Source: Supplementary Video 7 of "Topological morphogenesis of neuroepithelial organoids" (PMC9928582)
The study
The authors grow free-floating neuroepithelial organoids from mouse embryonic stem cells (E14), image them in 3D with or without retinoic acid or drugs, and measure the geometry and topology of their epithelia.

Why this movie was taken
It supplies surface curvature measurements, used to estimate bending energy over time, for an organoid not given retinoic acid. The organoid was labelled with SiR-actin and imaged on a light sheet microscope from day 2 to day 4 of differentiation, one z stack every 30 min (3 µm steps, 200 µm depth). The movie shows no raw fluorescence: it is a single-panel computer rendering of triangulated meshes of the apical surfaces (those facing the fluid-filled lumens), segmented from the actin signal. The outer organoid boundary is not drawn. Colour gives local mean curvature H, from dark blue (-0.020 per µm) through white (0.030, not zero) to dark red (0.080). Printed clock: 3.5 to 49.5 hr. No length scale bar.

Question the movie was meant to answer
How do the shape and local mean curvature of the apical surfaces change, if at all, between day 2 and day 4 without retinoic acid?

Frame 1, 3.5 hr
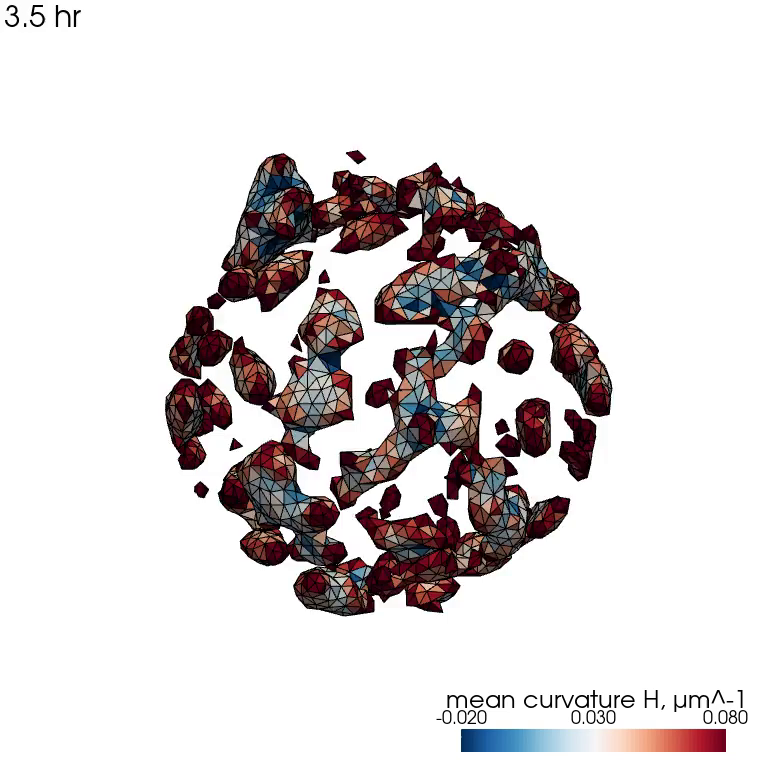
Mouse embryonic stem cells in this floating organoid are becoming neuroepithelium, a sheet of elongated, polarised cells. In such epithelia the apical ends carry a contractile actomyosin belt and tight junctions that seal fluid-filled lumens, while the basal ends face outward or toward neighbouring epithelium. SiR-actin labels the actin-rich apical faces, so each mesh is the wall of one lumen and the gaps between meshes are presumably filled by unseen cell bodies. Lumen pressure, apical contractility, proliferation and fusion of neighbouring epithelia could all reshape these walls. The movie asks what they do without retinoic acid, using mean curvature as an input to bending energy.

At 3.5 hr the organoid has no single dominant cavity. Its cells have organised around dozens of seemingly separate apical surfaces, many near the outline of a roughly spherical aggregate. The smallest lumens are closed and rounded, with H near or above 0.08 per µm, meaning radii of about 12 µm or less, although fragments of a few triangles are too coarse for reliable curvature. Larger lumens are elongated or branched: their broad walls are flatter, and their necks and junctions dip to low or negative H. Those necks could be recent fusions or incomplete separations; one frame cannot tell.

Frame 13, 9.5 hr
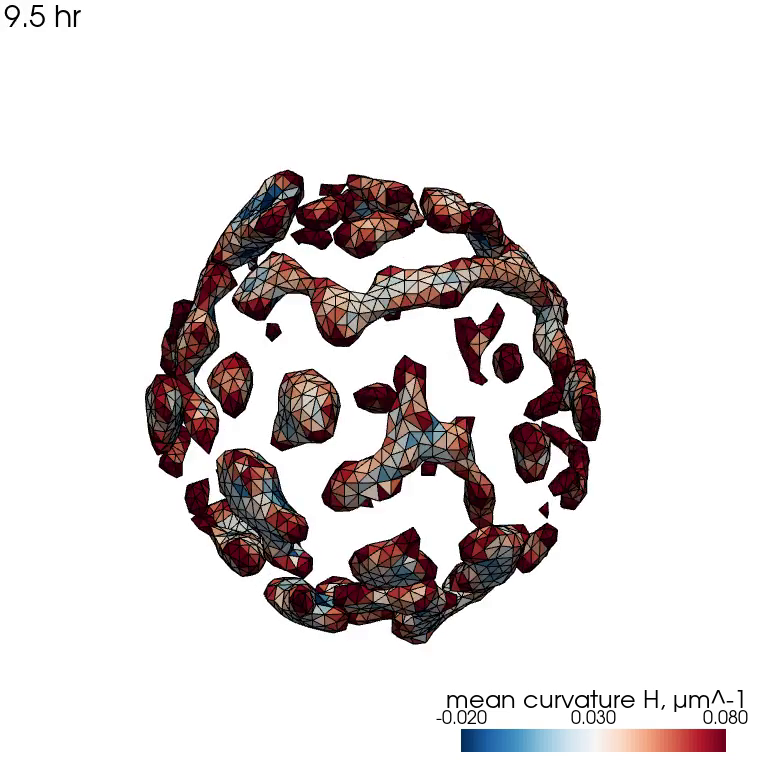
The organoid's lumens are reconnecting into longer tubes rather than simply inflating, and links are lost as well as gained. By 4.5 hr the left-hand chain has split at its low-H neck: its upper bulb now belongs to a tube crossing the upper organoid, while its lower body is an isolated, rounding lumen. The central Y also loses the limb that seemed to join it to the upper lumen at 3.5 hr. That limb stays with the tube as a small arm, then detaches by about 6.5 hr and touches the tube again only briefly near 7.5–8 hr. The tube meanwhile reaches a neighbour on its left, and by 9.5 hr its walls are smoother, mostly H 0.03–0.06 per µm, equivalent to cylinder radii of roughly 8–17 µm.

The Y itself stays in one piece and, from about 7.5 hr, sends a thin, highly curved arm to the lumen below. Cells between neighbouring lumens probably rearrange their junctions so that apical faces merge, with cortical tension smoothing the join. At least two of the earlier necks have thus separated. The fastest switches fall within the first hour and may partly reflect segmentation of very narrow links. Many small, highly curved lumens persist, and no dominant cavity has formed.

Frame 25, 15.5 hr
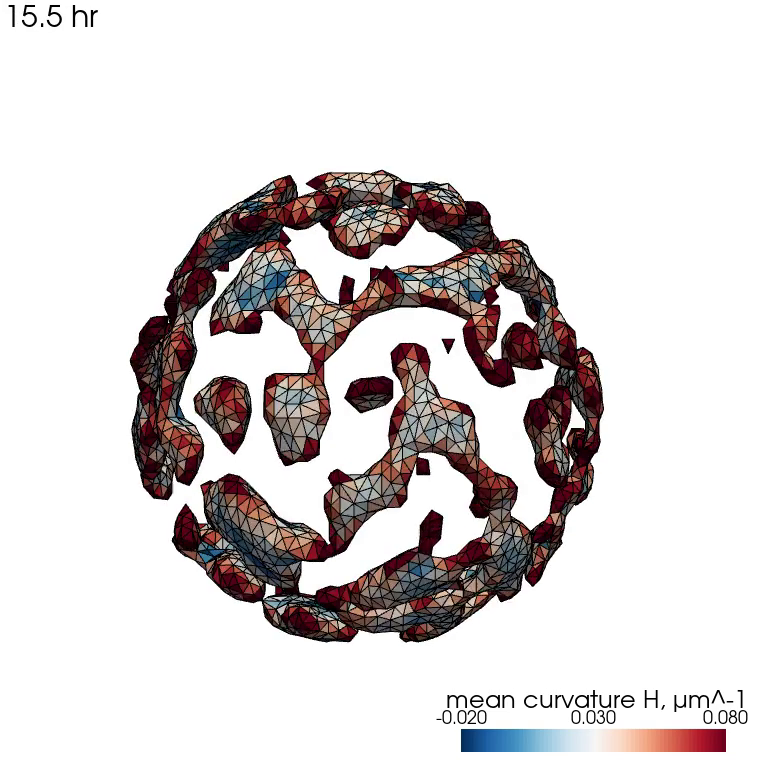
The organoid's lumens keep joining into a branched network, and the larger ones broaden into flattened chambers. The upper tube retakes the small, highly curved lumen it had shed at its right end: contact is back by about 10 hr, and by 11.5 hr the piece is a downward arm again. Its left end widens gradually, with H falling to near or below zero on the broad face while the rims stay above about 0.06 per µm, so bending is increasingly concentrated at the edges.

The lumen that separated at 4.5 hr elongates instead of staying rounded, and from 15.0 hr a thin neck rejoins it to the upper tube, so that separation was reversible. Its lower end touches the Y's left arm at 15.0 hr but is free again at 15.5 hr. The Y keeps its lower link, which pinches near 11–11.5 hr and then thickens. Its left arm reaches the lower-left lumen, though projection could mimic contact. These newest links are provisional: a similar thin bridge on the left came and went.

The aggregate widens only slightly. Neighbouring apical faces are probably merging, with tension smoothing the joins; uniform inflation would favour rounding, not flattening.

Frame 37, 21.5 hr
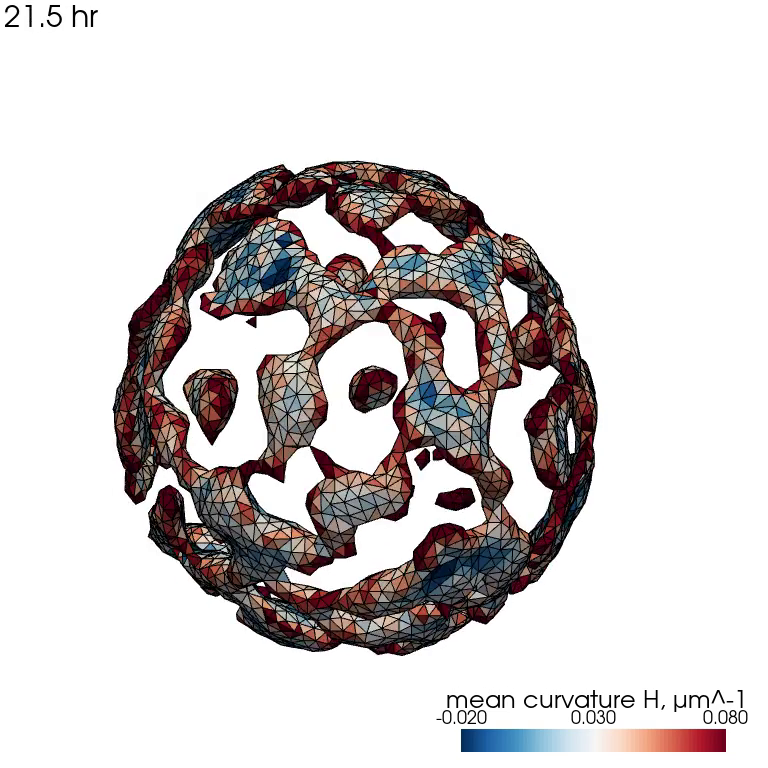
The organoid's lumens now join into closed loops, so its apical surface gains holes as well as losing separate pieces. By about 17.5–18 hr the central Y's upward arm reaches the upper tube while the tube's right downward arm reaches the Y, outlining a window presumably occupied by unseen cells. Both contacts thin to almost nothing near 19 hr and recover by about 20 hr. The tube itself is nearly severed beside the upward arm from about 17.5 hr until 20 hr, when its two halves and the arm meet.

The rejoined left lumen keeps its neck, which thickens. Its lower end makes a brief contact with the Y around 18.5 hr, then links to the lower-left lumen, itself now joined to the peripheral chain. The Y's direct link to that lower-left lumen opened around 19.5 hr, so it was not stable.

Broad chambers reach H near −0.02 per µm while rims stay high. Two small lumens remain isolated and rounded, so growth is not uniform. Durable links probably reflect apical junctions remodelling between neighbouring epithelia; fleeting ones may be segmentation of narrow gaps.

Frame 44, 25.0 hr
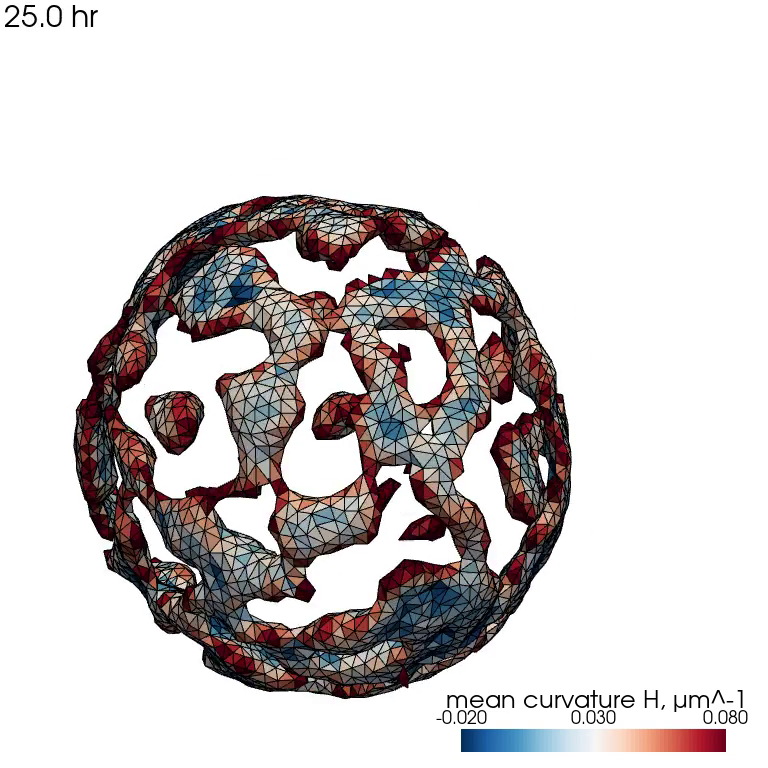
The organoid's network is consolidating: lumens that were isolated or barely touching are being incorporated, so the apical surface has fewer pieces and more loops. The small rounded lumen inside the central window sits against the Y's wall by about 23.5 hr and has a clear neck into it by 24.5 hr. The tiny lumen beside the upper tube also becomes a bump on its wall. The tube's right arm wavers around 23.5 hr, then joins the Y broadly, with low H across the join, so that loop now looks durable.

The left lumen's lower end regains contact with the Y's left chamber, which also appears to touch the lower-left lumen again, outlining a smaller window. These links stay thin and highly curved, hence provisional. A slender link from the upper tube toward the top rim is lost.

One small lumen on the left remains separate, so proximity to a neighbouring apical face probably matters. If the joins are true fusions, each requires junctional remodelling through the intervening cells; inflation alone would not account for the persistent flat chambers.

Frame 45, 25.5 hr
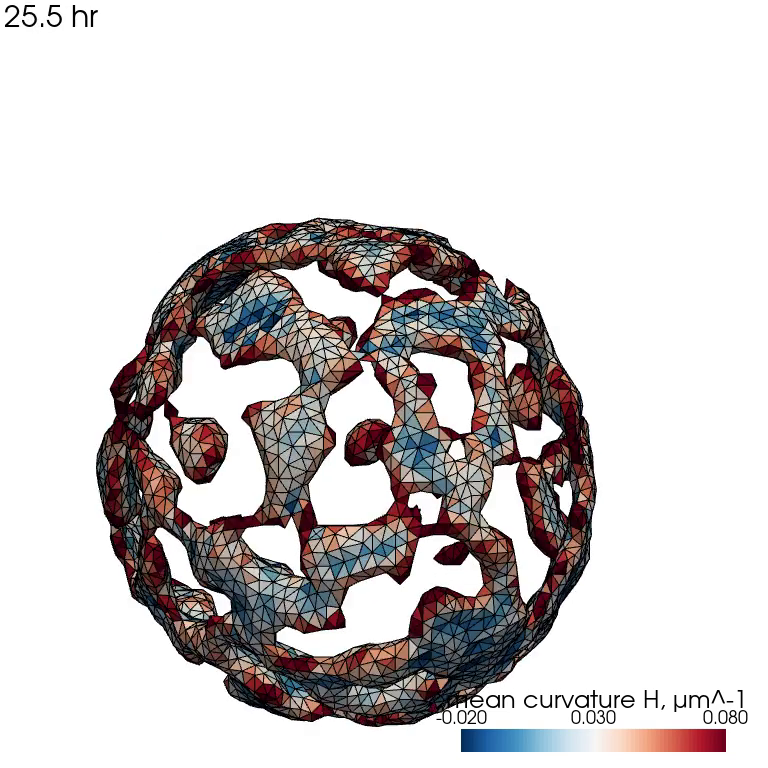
The organoid's apical network is still gaining links while some joins thin out, so consolidation is not one-way. The Y's left chamber now merges more broadly with the lower-left lumen: the rim that had separated their walls is replaced by low-H surface, so that provisional link looks more like a real join. The chamber's free spur on its other side now reaches the Y's descending limb as a thin, highly curved bridge, outlining another small window.

The tiny slit in the Y's broad junction opens wider, leaving only a thin strand above it, so the join I called durable is holding below but perforated. The upper tube's halves now meet at little more than a point.

Epithelial cells probably exchange apical junctions where lumens abut. One 30-min step cannot separate this from segmentation of narrow passages, so the new bridge and the widened hole stay provisional. All lumens shift together, which is drift of the floating organoid, not migration.

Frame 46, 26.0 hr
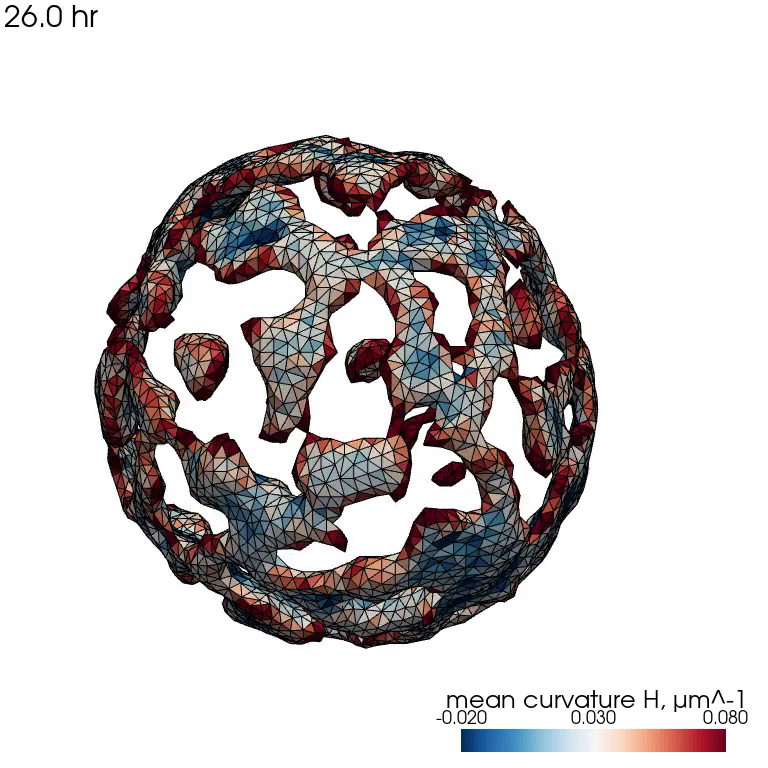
The organoid's apical network keeps its broad joins and loses its slender ones, which suggests that width is a better guide to persistence than first contact. The upper tube's halves, which met at a point, are now joined by a wide wall of H near 0.03 per µm. The chamber's low-H merger with the lower-left lumen also holds, and the hole in the Y's junction shrinks, so its widening was not sustained.

In contrast, the left lumen has lost its thin link to the lower-left lumen, leaving two blunt, highly curved ends, and barely touches the chamber. The chamber's bridge to the descending limb is gone, leaving a stub, while its attachment to the Y thins to strands. The small windows there have therefore opened or been redrawn.

Narrow lumen necks probably close as neighbouring cells rejoin, or fall below what segmentation resolves; 3 µm steps make the latter plausible. The common upward shift is drift.

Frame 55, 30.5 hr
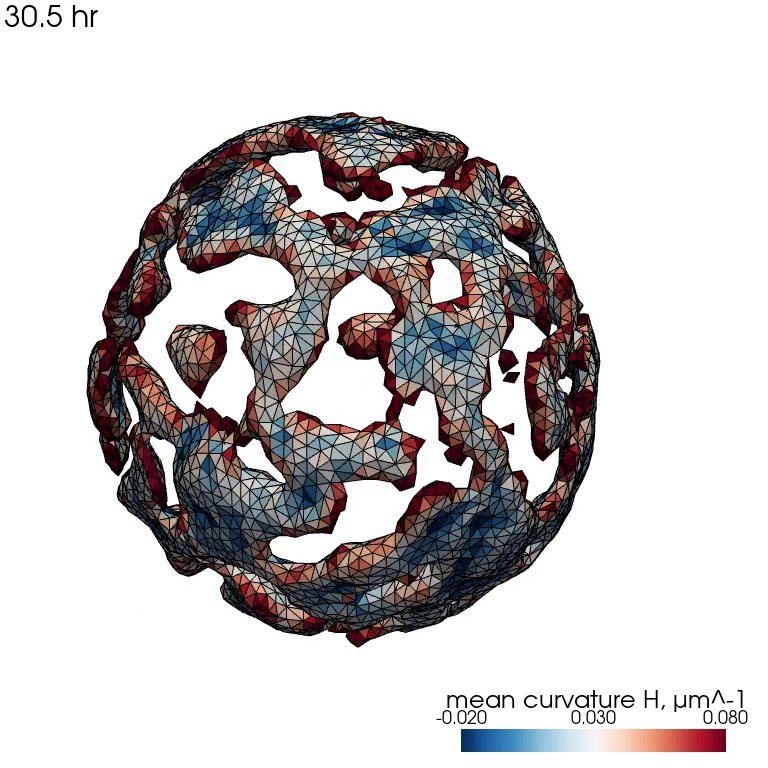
The organoid's apical network is turning one of its flickering contacts into a lasting join. The left lumen's lower end, which had touched the chamber only briefly, connects by about 27.5 hr and stays connected. The neck widens until, at 30.5 hr, its wall lies near H 0.03 per µm, about that of the neighbouring tubes. This qualifies my last note: slender contacts often fail, but repeated contact can precede a broad fusion. Apical junctions probably need to remodel first, after which cortical tension could widen and smooth the passage.

The hole in the Y's junction has closed, leaving a broad, low-H plate, and the window above it has shrunk. The lower chambers also show more surface near or below zero H, again with bending concentrated at their rims.

In contrast, the chamber's attachment to the Y, broad at 28–28.5 hr, narrows again to a thin strand, so it remains provisional. The rounded lumen on the left also joins and leaves: the left lumen grows a highly curved side spur that touches it from 28.0 to about 29.5 hr and then lets go. By 30.5 hr that lumen is separate again, with its lower tip close to the lower-left lumen.

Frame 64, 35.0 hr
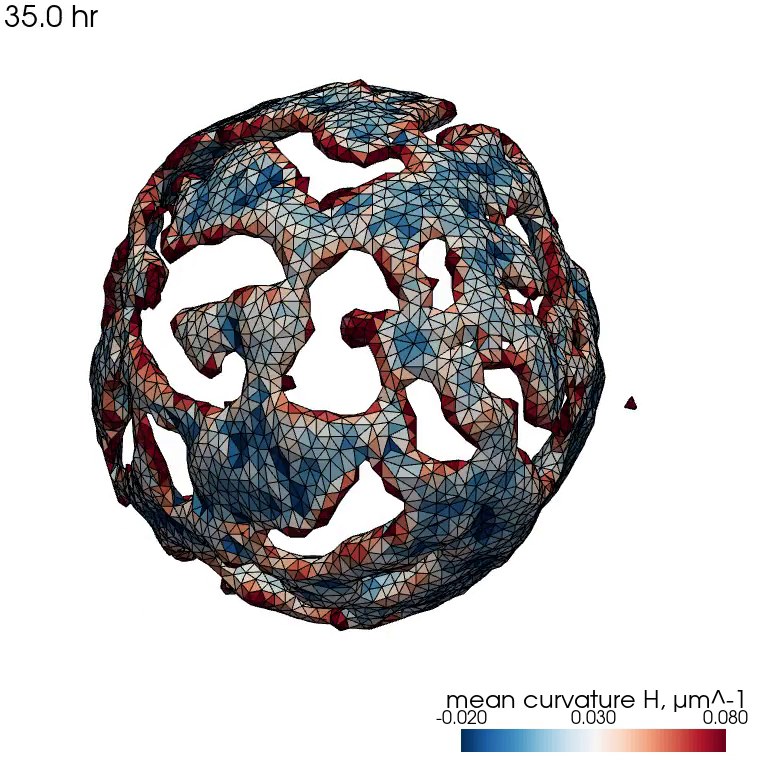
The organoid's separate apical surfaces are becoming one continuous, perforated sheet, as contacts turn into broad joins and smaller windows fill in. The last isolated rounded lumen on this face regains the left lumen's side spur at about 31 hr and has a real neck by 31.5 hr, while the touch its tip makes to the lower-left lumen at 31.0 hr does not last. Its bulb persists beside a low-H neck, so it has not simply collapsed. This is a second contact that failed once before becoming broad.

The lower-right chamber meets the Y's left chamber from about 31 hr and is broadly joined by 33 hr, while the strand from that chamber to the Y thickens from about 32 hr. By 35.0 hr these joins enclose windows above, below and beside them, and the repeatedly thinned link now looks durable. The small window between the left lumen, chamber and lower-left lumen closes into a low-H plate, while the upper tube gains a wide connection to the top rim from about 33 hr.

The intervening cells have probably withdrawn from these windows as apical junctions remodelled, leaving bending at the remaining edges. The knob in the central window shrinks to a highly curved stub, perhaps being resorbed.

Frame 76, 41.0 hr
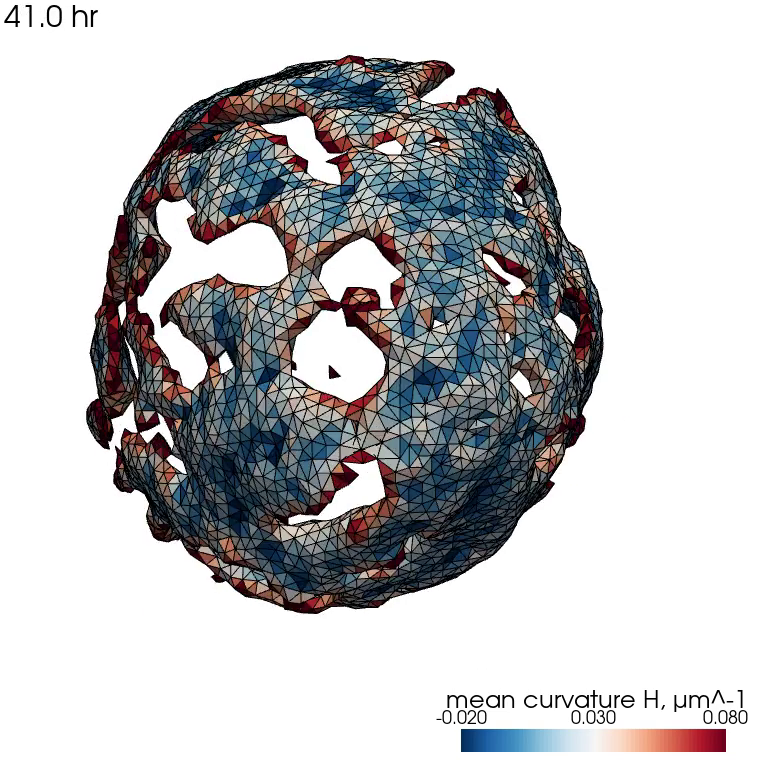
The organoid's apical surfaces are coalescing into a broad, nearly continuous sheet, mainly by filling the windows between lumens. To the right of the central Y, the upper slit loses about two thirds of its visible area between 35.0 and 36.0 hr, flickers as a small hole, and is gone by 39 hr. The larger window below it shrinks by more than half between 38 and 39 hr, holds at that size until 40.5 hr, and is filled at 41.0 hr. The new wall has H between roughly zero and 0.03 per µm. With fewer rims, bending should concentrate at the remaining holes. The cells presumably bridging these windows probably withdraw or exchange junctions, letting lumens merge around them.

The rounded bulb on the left touches the lower-left wall at 37.5 hr and is joined to it from 38.5 hr, enclosing a small hole. My suggestion that the central knob was being resorbed now looks wrong: it persists and reaches the opposite wall as a thin, highly curved bridge at 40.0 hr, lets go at 40.5 hr and is back at 41.0 hr, splitting the window but still provisional.

Fusion is not universal. The upper-left chamber loses its peripheral link around 40 hr, enlarging that window, and the left margin fragments, though poor segmentation at the edge could contribute.

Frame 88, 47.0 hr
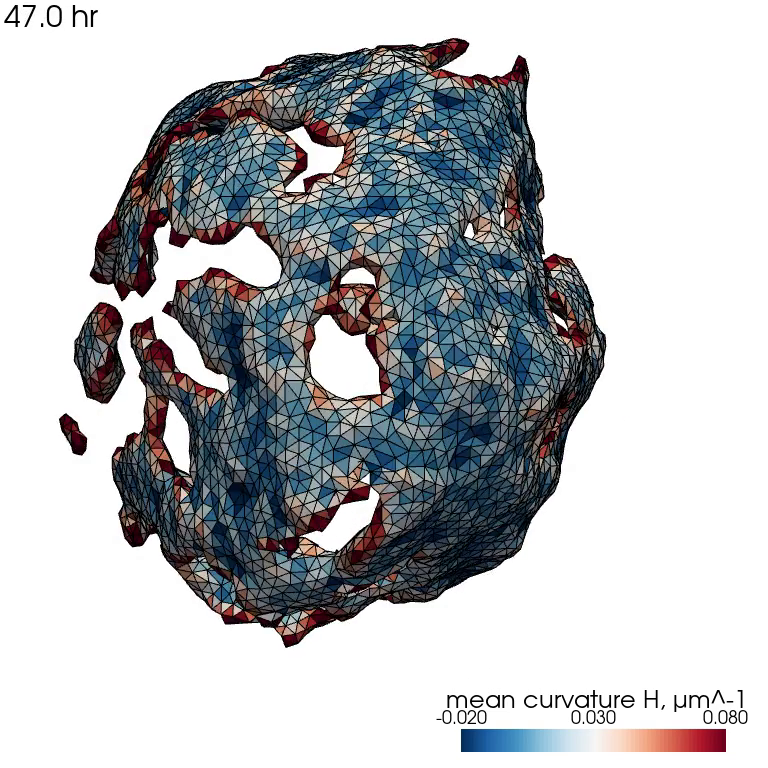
The organoid's apical surface is still coalescing into a perforated shell, but its left margin appears to split. On the right, the epithelium fills most of the remaining slits by 45–47 hr, leaving a wide face with H mostly between zero and 0.02 per µm. That approaches what a smooth, organoid-sized shell would have, so tube width sets less of the curvature now, and bending is concentrated at the remaining rims.

The central bridge is thicker by 42 hr and stays continuous through 47 hr, although its shape changes around 45 hr. The opening above it shrinks, losing most of its area between 44.5 and 47 hr, so this contact has behaved as a lasting join. Near the lower-left wall, another link opens and reforms.

On the left, a spindle-shaped lumen separates by about 43 hr, is caught by a thin strand at 43.5 hr and then stays isolated, with high curvature along its rims. Its neck could have pinched shut as cells rejoined across it. The SiR-actin projection of this organoid is dimmer along that margin, however, so missed narrow links remain a possible explanation. The shell also loses its rounded outline at the upper right, where a notch forms beside a bulge, perhaps through uneven growth.

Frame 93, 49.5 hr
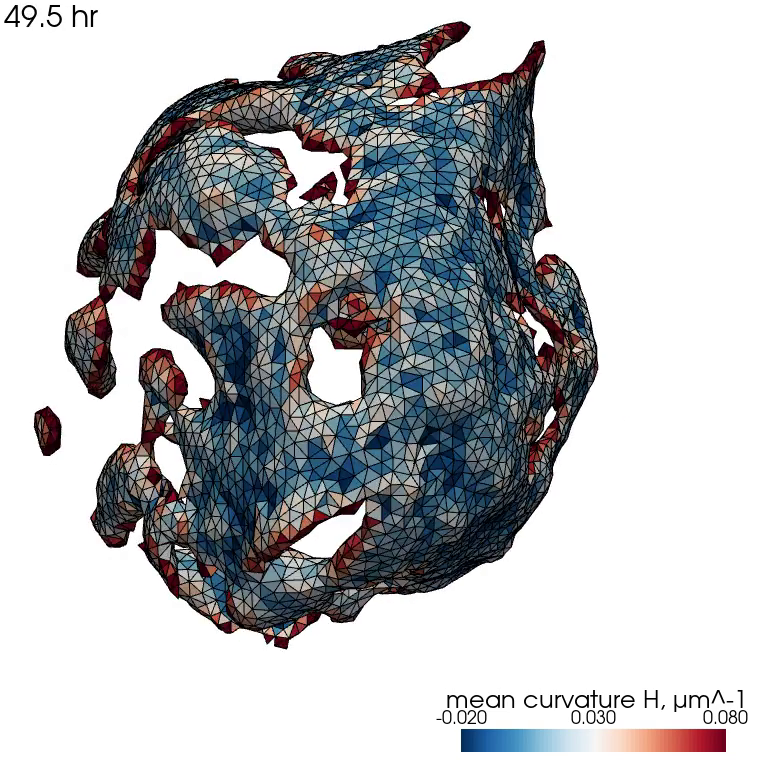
The organoid ends this interval as one dominant, perforated apical surface that is still being remodelled. The small opening above the central bridge narrows and closes by about 49 hr, so the bridge's side of the window has fused into the wall and left a curved knob. A tiny hole near the lower window also fills.

Elsewhere the epithelium opens: slits widen on the right flank and one appears near the top from 48.5 hr, which qualifies my last note's picture of steady filling there. On the left, the spur abruptly loses its wall attachment by 49.5 hr and becomes a rounded bulb on a thin neck. The spindle-shaped lumen touches the lumen above only fleetingly, at 47.5 and again at 49.5 hr, so that link is provisional.

Merging and pinching probably both reflect apical junction exchange. Without retinoic acid, this organoid has gone from many curved lumens to broad, low-H walls, with bending concentrated at rims.

